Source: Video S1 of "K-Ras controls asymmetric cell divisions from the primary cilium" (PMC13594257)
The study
The authors use the mouse skeletal muscle cell line C2C12, which contains stem-like and progenitor cells, some carrying a primary cilium, to study how Ras proteins relate to cilia, cell division and muscle differentiation.

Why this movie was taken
It is part of the basic description of cilia in proliferating cells, without Ras manipulation. Live C2C12 cells in medium with about 9% serum were transfected with Arl13B-mCherry (red, ciliary marker) and EGFP-centrin (green, marks centrioles). Single panel; each frame is a collapsed confocal Z-stack (0.3 µm between sections, 40x objective). The printed clock (read as h:min:s) runs from 00:00:00 to 09:00:00. The methods state a stack every 5 min, but the file's 55 frames suggest about 10 min per frame. Scale bar 10 µm. At time 0 the authors' circle marks a cell with a visible cilium and mother and daughter centrioles. Pink and yellow outlines are drawn by the authors to mark cells being followed.

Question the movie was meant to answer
What happens over time to the cilium and centrioles of a ciliated, proliferating cell and any cells it gives rise to?

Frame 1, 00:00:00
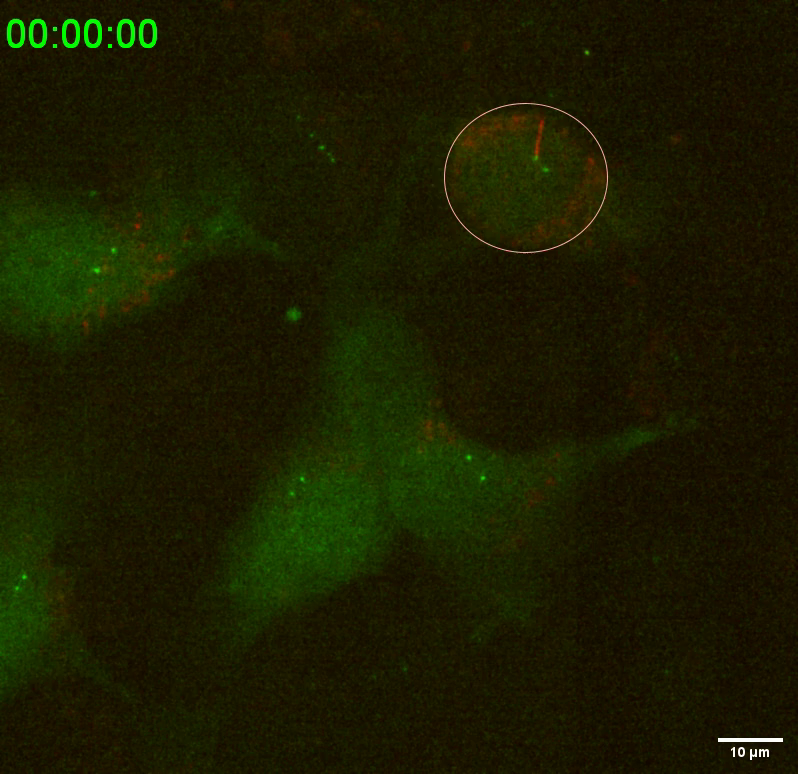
The circled C2C12 myoblast carries a primary cilium while belonging to a proliferating population, so its centrioles have two jobs. The mother centriole, docked as a basal body, templates the ciliary axoneme; in S phase both centrioles normally duplicate, and the two resulting pairs later organise the spindle poles. Cycling cells therefore usually shorten, shed or internalise the cilium before or around mitosis, and in other cell types the daughter inheriting the older mother centriole often reciliates first. Arl13B, a membrane-anchored small GTPase, reports ciliary membrane, and centrin reports centrioles. The movie asks whether this cell keeps its cilium, divides, and passes ciliation to its progeny.

At present the cell is ciliated, with a straight Arl13B-positive cilium about 6 µm long in projection. Its base meets one centrin focus, presumably the mother centriole, and a second focus about 2 µm away is probably the daughter. Two resolved foci fit an unduplicated G0/G1 pair, but closely apposed procentrioles could be unresolved, so the cycle stage remains open. Arl13B also marks scattered patches in the cytoplasm, probably endomembranes or overexpressed protein. Several brighter neighbours show paired centrioles without an obvious cilium, so ciliation differs between cells even though both markers are expressed.

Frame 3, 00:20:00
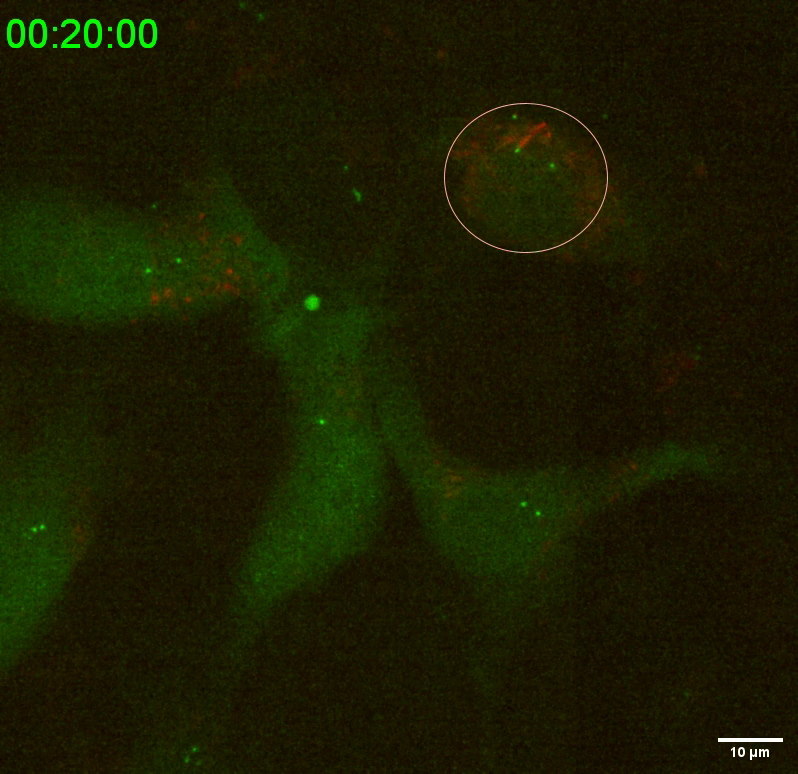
The circled myoblast keeps its cilium while its two centrioles move apart, so the pair is loosening without ciliary disassembly so far. The centrin foci separate progressively, from about 2 to 3.5 to nearly 6 µm in projection, and the Arl13B-positive cilium stays attached to one of them. This supports calling that focus the mother. The cilium hooks over, then lies tilted with a bent tip at roughly its original 6 µm; this looks like passive bending or reorientation, not resorption.

Separation could mean loss of the centrosome linker before mitosis, or the roaming of an unduplicated daughter centriole known from G1 cells. Unlabelled neighbours' pairs argue for caution: one closes to about 1 µm and reopens within the same interval, so spacing alone does not set cycle stage. A third centrin-positive spot near the cell's edge appears only now and cannot be assigned as a centriole. Meanwhile the two adjoining central myoblasts draw apart, probably through migration.

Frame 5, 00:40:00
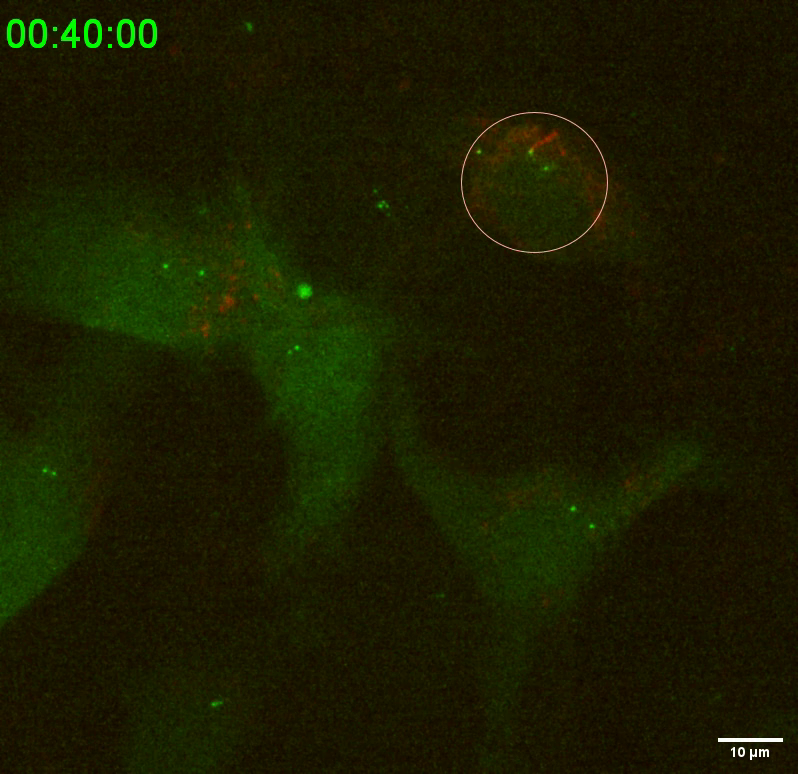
The circled myoblast brings its two centrioles back together while keeping its cilium, which weakens the idea that they were beginning a one-way, premitotic separation. Their centrin foci close from about 6 to 5 to 3.4 µm in projection, so my earlier "loosening" was better read as one phase of a reversible excursion. Microtubule- and actin-based forces on a loosely tethered daughter centriole could do this, although rotation of the pair would also shorten the projected distance. The Arl13B-positive cilium stays on the same focus at about 5 µm; tilt could explain the small difference, so resorption is not shown. The third centrin spot persists and shifts along the cell's edge, but without a clear partner it could be an aggregate.

Neighbouring pairs are just as mobile: the spread, triangular myoblast's opens from 2.6 to nearly 9 µm, then closes to 4 µm. The central myoblast withdraws its lower end, and its centrosome moves about 12 µm toward the adjoining left-hand cell, probably as part of migration.

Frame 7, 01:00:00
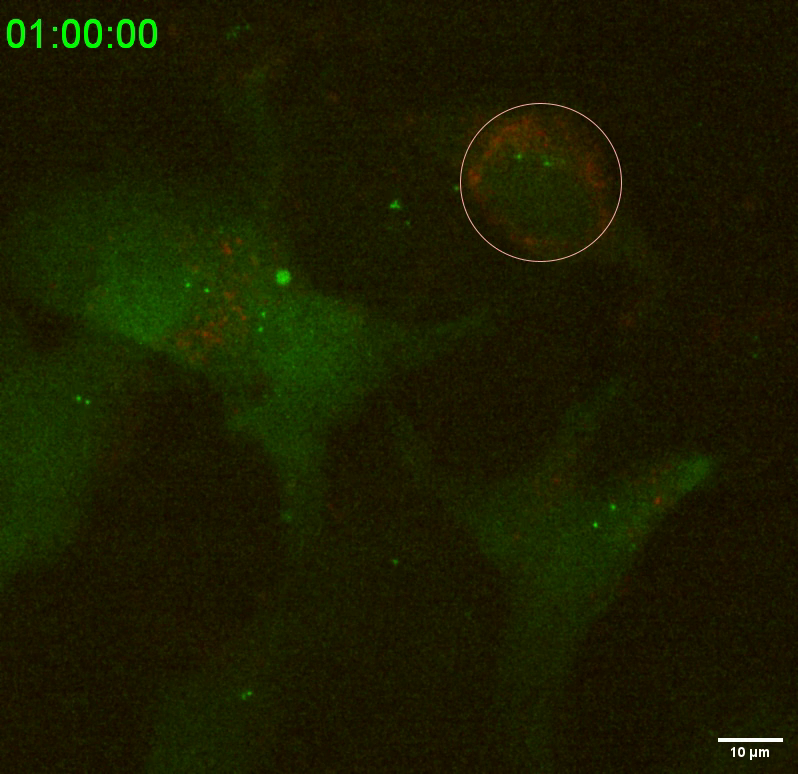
The circled myoblast loses its cilium in this interval, dimming before it disappears. At 40 min the Arl13B rod was about 5 µm long; at 50 min a straight rod of roughly 4–5 µm still points away from the same centrin focus, but only about half as bright, and by 60 min neither focus carries one. Losing the last 4 µm within ten minutes (at least 0.4 µm/min) is faster than gradual resorption in cultured kidney cells (about 0.02–0.03 µm/min), where whole-cilium shedding takes under 90 s and can follow a gradual phase (PMC6699714). Unusually fast resorption, or loss of ciliary membrane followed by shedding or internalisation, would both fit. No detached piece is visible, and a dim or steeply tilted cilium remains possible.

Arl13B now lies in patches around the nucleus, probably endomembranes. The two centrin foci stay about 3–4.5 µm apart beside the nucleus, so loss of cilium signal does not coincide with pole-like separation. One focus looks elongated, possibly a doublet, but duplication is unresolved. The third spot drifts beyond the circled area, which further weakens it as a centriole.

Neighbours keep migrating: the central myoblast extends a new protrusion toward the circled cell, and the lower-left cell's centrosome advances about 12 µm.

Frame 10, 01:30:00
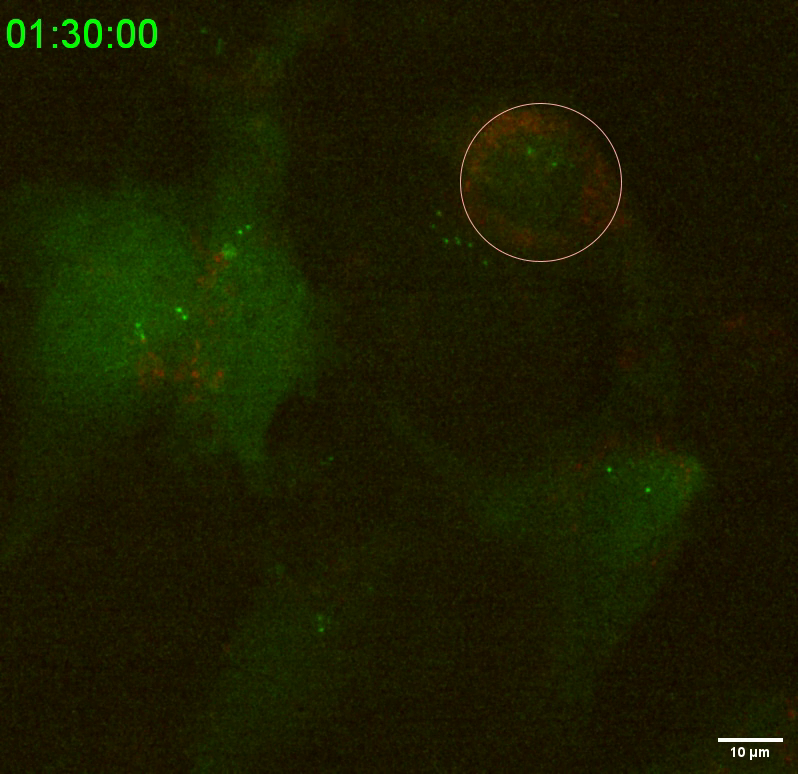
The circled myoblast remains without a visible cilium, which makes true loss likelier than a steep tilt, since no Arl13B rod returns on either centriole. It still looks like an interphase cell: Arl13B patches ring the nucleus, and the centrin foci open to about 6 µm, then return to about 4 µm, so cilium loss has not led to progressive pole separation. A loose cluster of at least five centrin-positive dots gathers just outside the circle; that many small, scattered dots suggests aggregates or vesicles rather than centrioles.

The neighbours remodel faster. The central myoblast retracts its protrusion toward the circled cell and shortens its lower tail, while its centrosome moves about 13 µm toward the process above, probably repolarising for migration. The lower-left cell crowds in, bringing three centriole pairs, one per cell, close together; this is convergence, with no sign of fusion. The triangular cell retracts its upper arm; its pair opens to about 7 µm, then swivels at nearly constant spacing, so rotation accompanies genuine separation.

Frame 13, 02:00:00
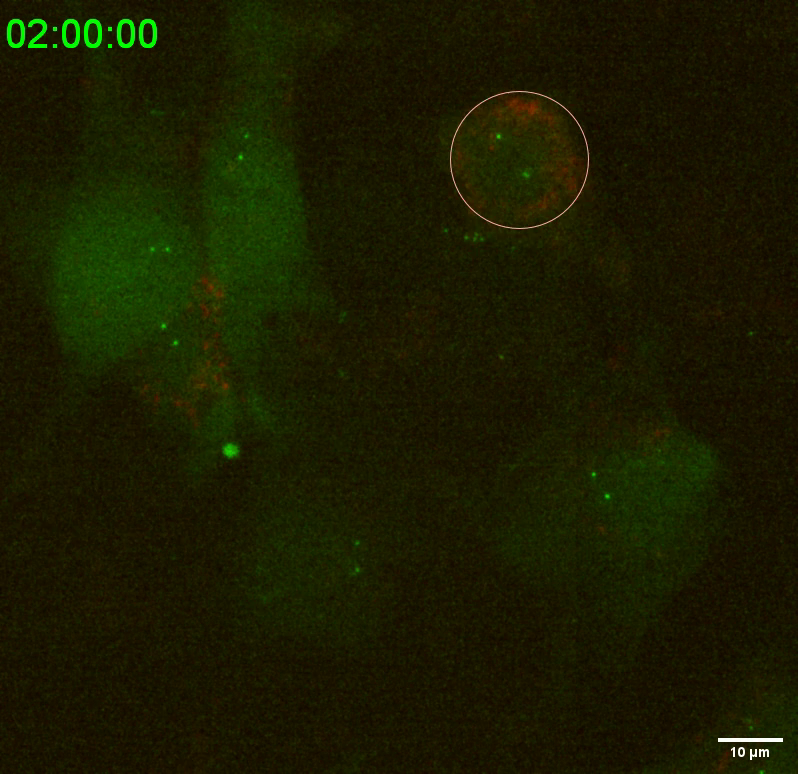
The circled myoblast now looks as if it is entering mitosis, about an hour after its cilium disappeared. Its centrin foci part steadily from about 4 to 6 to 7 µm and hold there, beyond the 6 µm of earlier excursions, which revises my view that cilium loss had not led to pole separation. By 2 h they flank the cell centre, the Arl13B-positive membranes have drawn into a tighter, rounder rim, and the faint process toward the triangular cell has faded. Rounding plus flanking foci suggests centrosomes becoming spindle poles. Without a DNA or tubulin marker this is an inference, and the paired centrioles expected at each pole are unresolved.

Neighbouring pairs still open and close reversibly: the lower cell's goes from 2 to nearly 7, then 4 µm as it retracts its long process and becomes compact. The central myoblast elongates and separates from its left neighbour, carrying its centrosome about 13 µm upward. A bright, 2–3 µm EGFP-rich body near its tail is probably a vesicle or bleb, far too large for a centriole.

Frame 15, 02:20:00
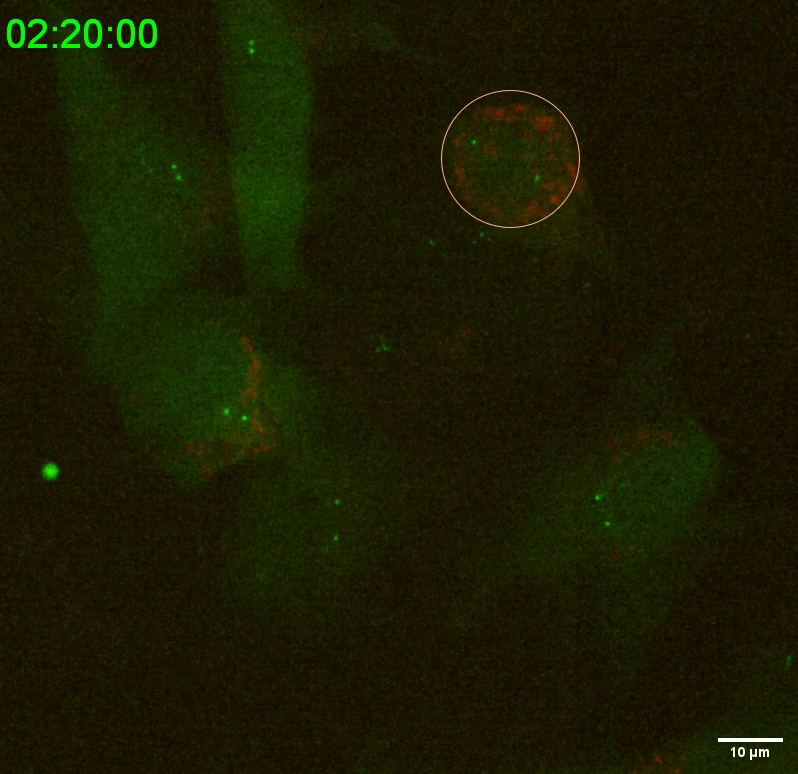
The circled myoblast has probably built a bipolar spindle, which strengthens the case for mitosis. Its centrin foci part from about 7 to 10.5 µm in ten minutes, then slow to about 11 µm on opposite sides of the cell centre. In other mammalian cells, motors such as kinesin-5 drive this kind of separation, and 10–12 µm is a typical metaphase pole spacing, but prometaphase remains possible. Arl13B-positive membranes now form a ring of patches around a clearer centre, as expected when endomembranes are excluded from a spindle. No cilium or cleavage furrow is visible, and two centrioles per pole are still unresolved.

Neighbouring pairs stay within about 6 µm. The central myoblast moves on, its centrosome travelling about 15 µm and its pair closing to 1–2 µm. In the lower-left cell, Arl13B gathers into a curved band, probably perinuclear endomembrane because it does not clearly arise from a centriole. The EGFP-rich body jumps about 29 µm clear of the cells, so it is more likely detached material than an attached bleb.

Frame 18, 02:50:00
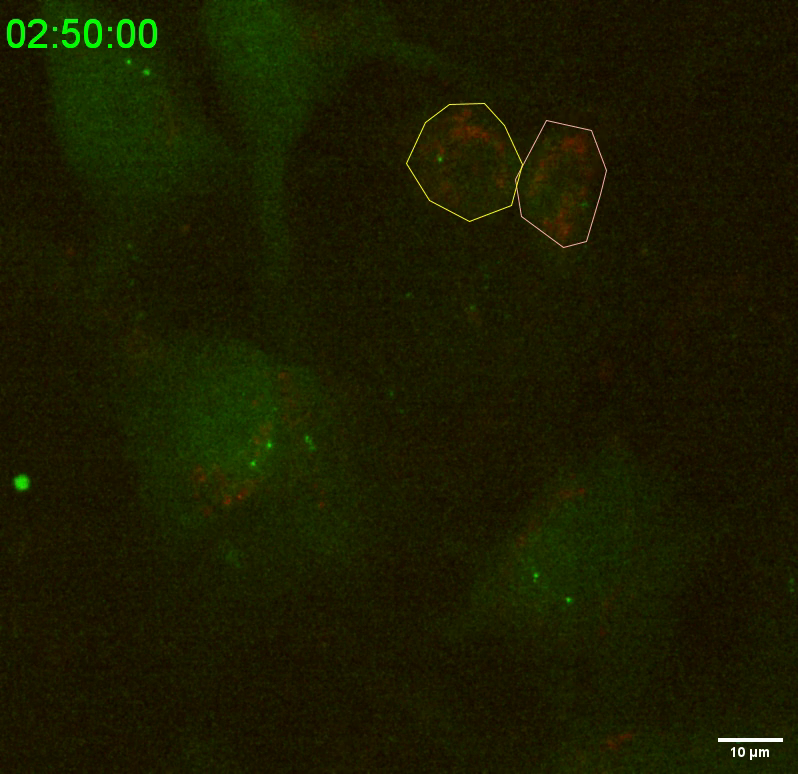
The circled myoblast divides, confirming that it was in mitosis and that the foci were spindle poles. At 2:30 they still sit about 12 µm apart in one cell; by 2:40 they are about 19 µm apart, one in each of two outlined daughters. Anaphase and cleavage therefore fell within roughly ten minutes, between frames. The foci reach about 23 µm by 2:50, when each lies toward the outer side of its daughter, as expected when each cell inherits one pole. Abscission is not shown, since a thin midbody bridge could be unlabelled.

Arl13B-positive membrane curves around a clearer centre in each daughter, probably a re-forming nucleus. Neither has a cilium yet, and which inherited the old basal body is unknown. Each daughter should hold two centrioles, but one focus is resolved.

The lower neighbour's pair becomes a tight cluster of at least three foci, possibly duplicated centrioles. The lower-left cell's Arl13B band breaks into patches, supporting endomembrane rather than a cilium.

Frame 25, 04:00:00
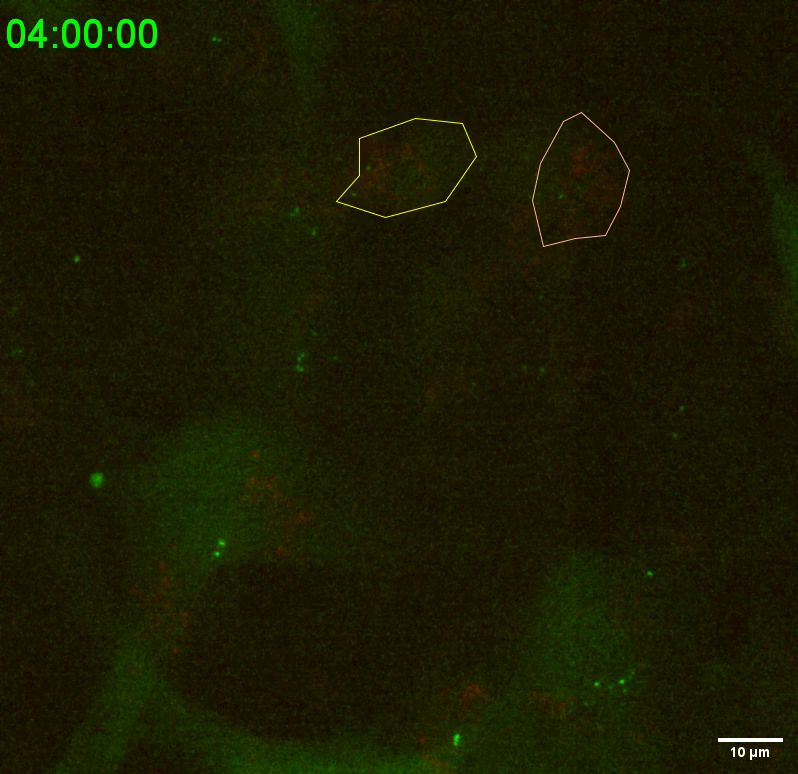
The two daughters leave mitosis and start to spread and migrate apart, without either showing a cilium. They stay side by side, about 14 µm between centres, until 3:10, then part to about 19 µm by 3:20 and 26 µm by 3:30, and afterwards hold roughly that spacing. The yellow-outlined daughter shrinks away first, then draws out a point on its far side, probably a new leading process; any thin midbody bridge would still be unlabelled. In both, Arl13B disperses from curved patches into dimmer cytoplasmic membrane. Each single pole focus resolves into two centrin dots, by about 3:00 in the yellow-outlined daughter and 3:30 in the pink-outlined one, reaching 3–5 µm apart by 4:00. This fits one disengaged centriole pair per G1 cell; in other mammalian cell lines the paired centrioles of each daughter also separate during cytokinesis (PMC2893098). Dim signal could hide a short new cilium.

The lower-left cell's pair shifts about 15 µm with its nucleus and closes from 4 to 2 µm. Between 3:10 and 3:50 a patchy Arl13B arc follows the nuclear edge near one centriole, then is lost by 4:00. Perinuclear membrane remains likelier, but a cilium is harder to exclude than I said.

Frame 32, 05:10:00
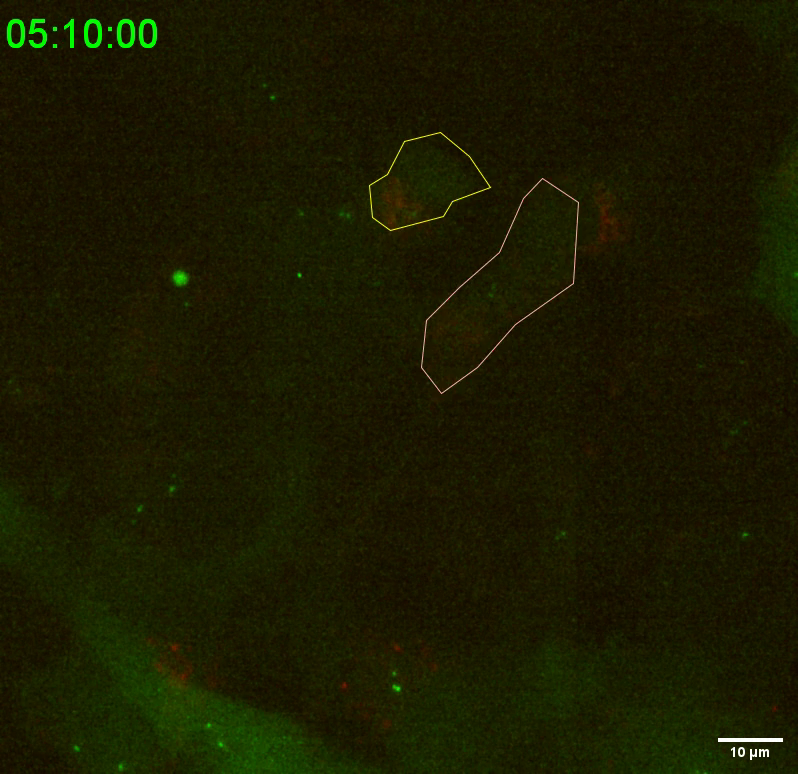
The pink-outlined daughter polarises and migrates back toward its sister. Mostly between 4:20 and 4:30 it changes from a compact cell about 20 µm long to a spindle-shaped one about 36 µm long, then swings its axis and comes to lie alongside the yellow-outlined daughter. Their centres close from 27 to about 20 µm, so the separation I described did not last. Its faint centrin pair stays near the middle of the long axis, with no Arl13B rod attached.

The yellow-outlined daughter stretches briefly, then becomes compact again, while its Arl13B gathers on one side as an irregular patch, probably endomembrane. Neither daughter shows a cilium about 2.5 h after division, though dim signal could hide a short one. An Arl13B patch inside the pink outline until 4:50 stays put as the outline moves off, so either it belongs to an overlapping cell or the drawn outline no longer covers the whole daughter.

The lower-left cell moves its centriole pair nearly 40 µm, and the pair opens to about 7 µm. The Arl13B patch beside its nucleus stays some 15 µm away, which again argues against a cilium.

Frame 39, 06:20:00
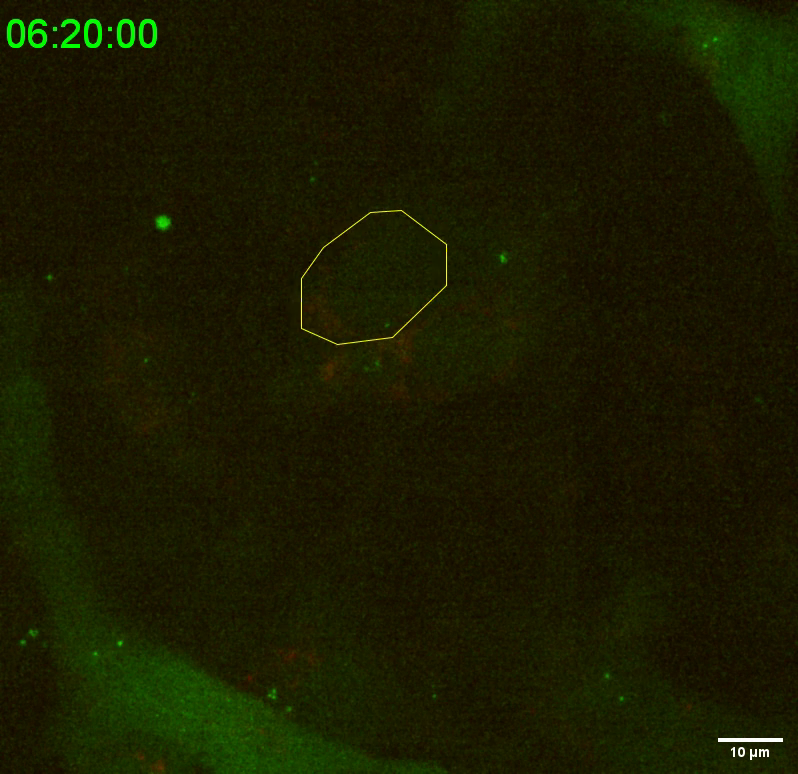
The two daughters stay in interphase and settle against each other instead of dispersing, still without a visible cilium about 3.7 h after division. The yellow-outlined daughter stays compact, about 15–16 µm across, until 5:40, then broadens to about 20–23 µm by 6:00 and holds there, probably flattening onto the substrate. Its Arl13B patch thins into a peripheral band, as redistributed endomembrane would. The pink-outlined daughter shortens from about 36 to 25–30 µm, and its centrin foci move from mid-cell toward the end facing its sister, probably repolarising. The Arl13B patch that its outline had left behind lies inside it again by 5:30, so that patch is probably this daughter's own membrane. Its outline is gone at 6:20, but Arl13B strands around a clear oval there, and its centrin foci beside them, suggest the cell remains; no rod arises from the foci.

A centrin pair crosses the yellow-outlined daughter and exits on the far side, so it probably belongs to an overlapping neighbour, making centriole assignment in that daughter uncertain.

A cell that entered from the lower edge around 3:50, distinct from the earlier lower neighbour, shows three to four close foci. Duplicated centrioles that have not separated as poles would explain them.

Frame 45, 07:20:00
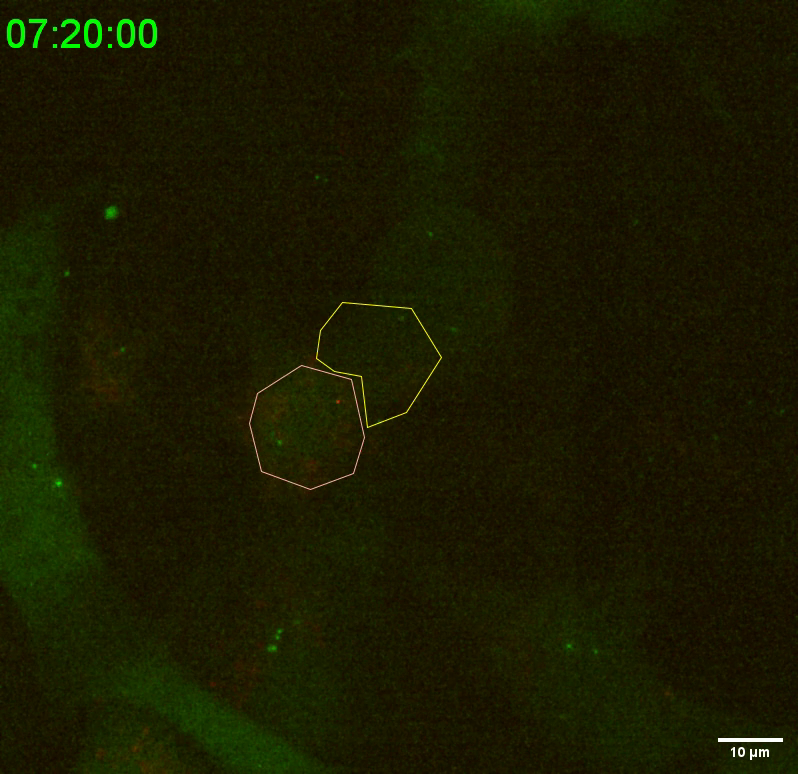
The pink-outlined daughter repolarises into a compact cell and may begin to regrow a cilium about 4.2 h after division. At 6:50 a faint, straight Arl13B streak of about 3 µm points away from its bright centrin focus, and at 7:00 one of about 2.5 µm is still attached; at 7:10–7:20 only a trace remains. Two frames of attachment suggest a nascent cilium, but a membrane strand from the adjoining Arl13B-positive region is not excluded. Its outline returns by 6:30, and its centrin foci can be followed through the gap, confirming that the cell had remained beside its sister. Mostly between 6:40 and 6:50 it shortens from about 27 to 20 µm while sliding away, and from 7:10 its sister curves around its flank. The yellow-outlined daughter shows no cilium.

Next to the yellow-outlined daughter, centrin foci spread around a faint round EGFP domain, the outer two from about 3 µm at 6:50 to 15 µm at 7:20. A third focus lies close by in each frame, so these probably belong to overlapping cells, and a premitotic separation of one pair is not established.

The left-hand cell shifts its body and centriole pair about 28 µm up its process, leaving a thinning tail, as migrating cells do. The foci of the cell at the lower edge stay clustered.

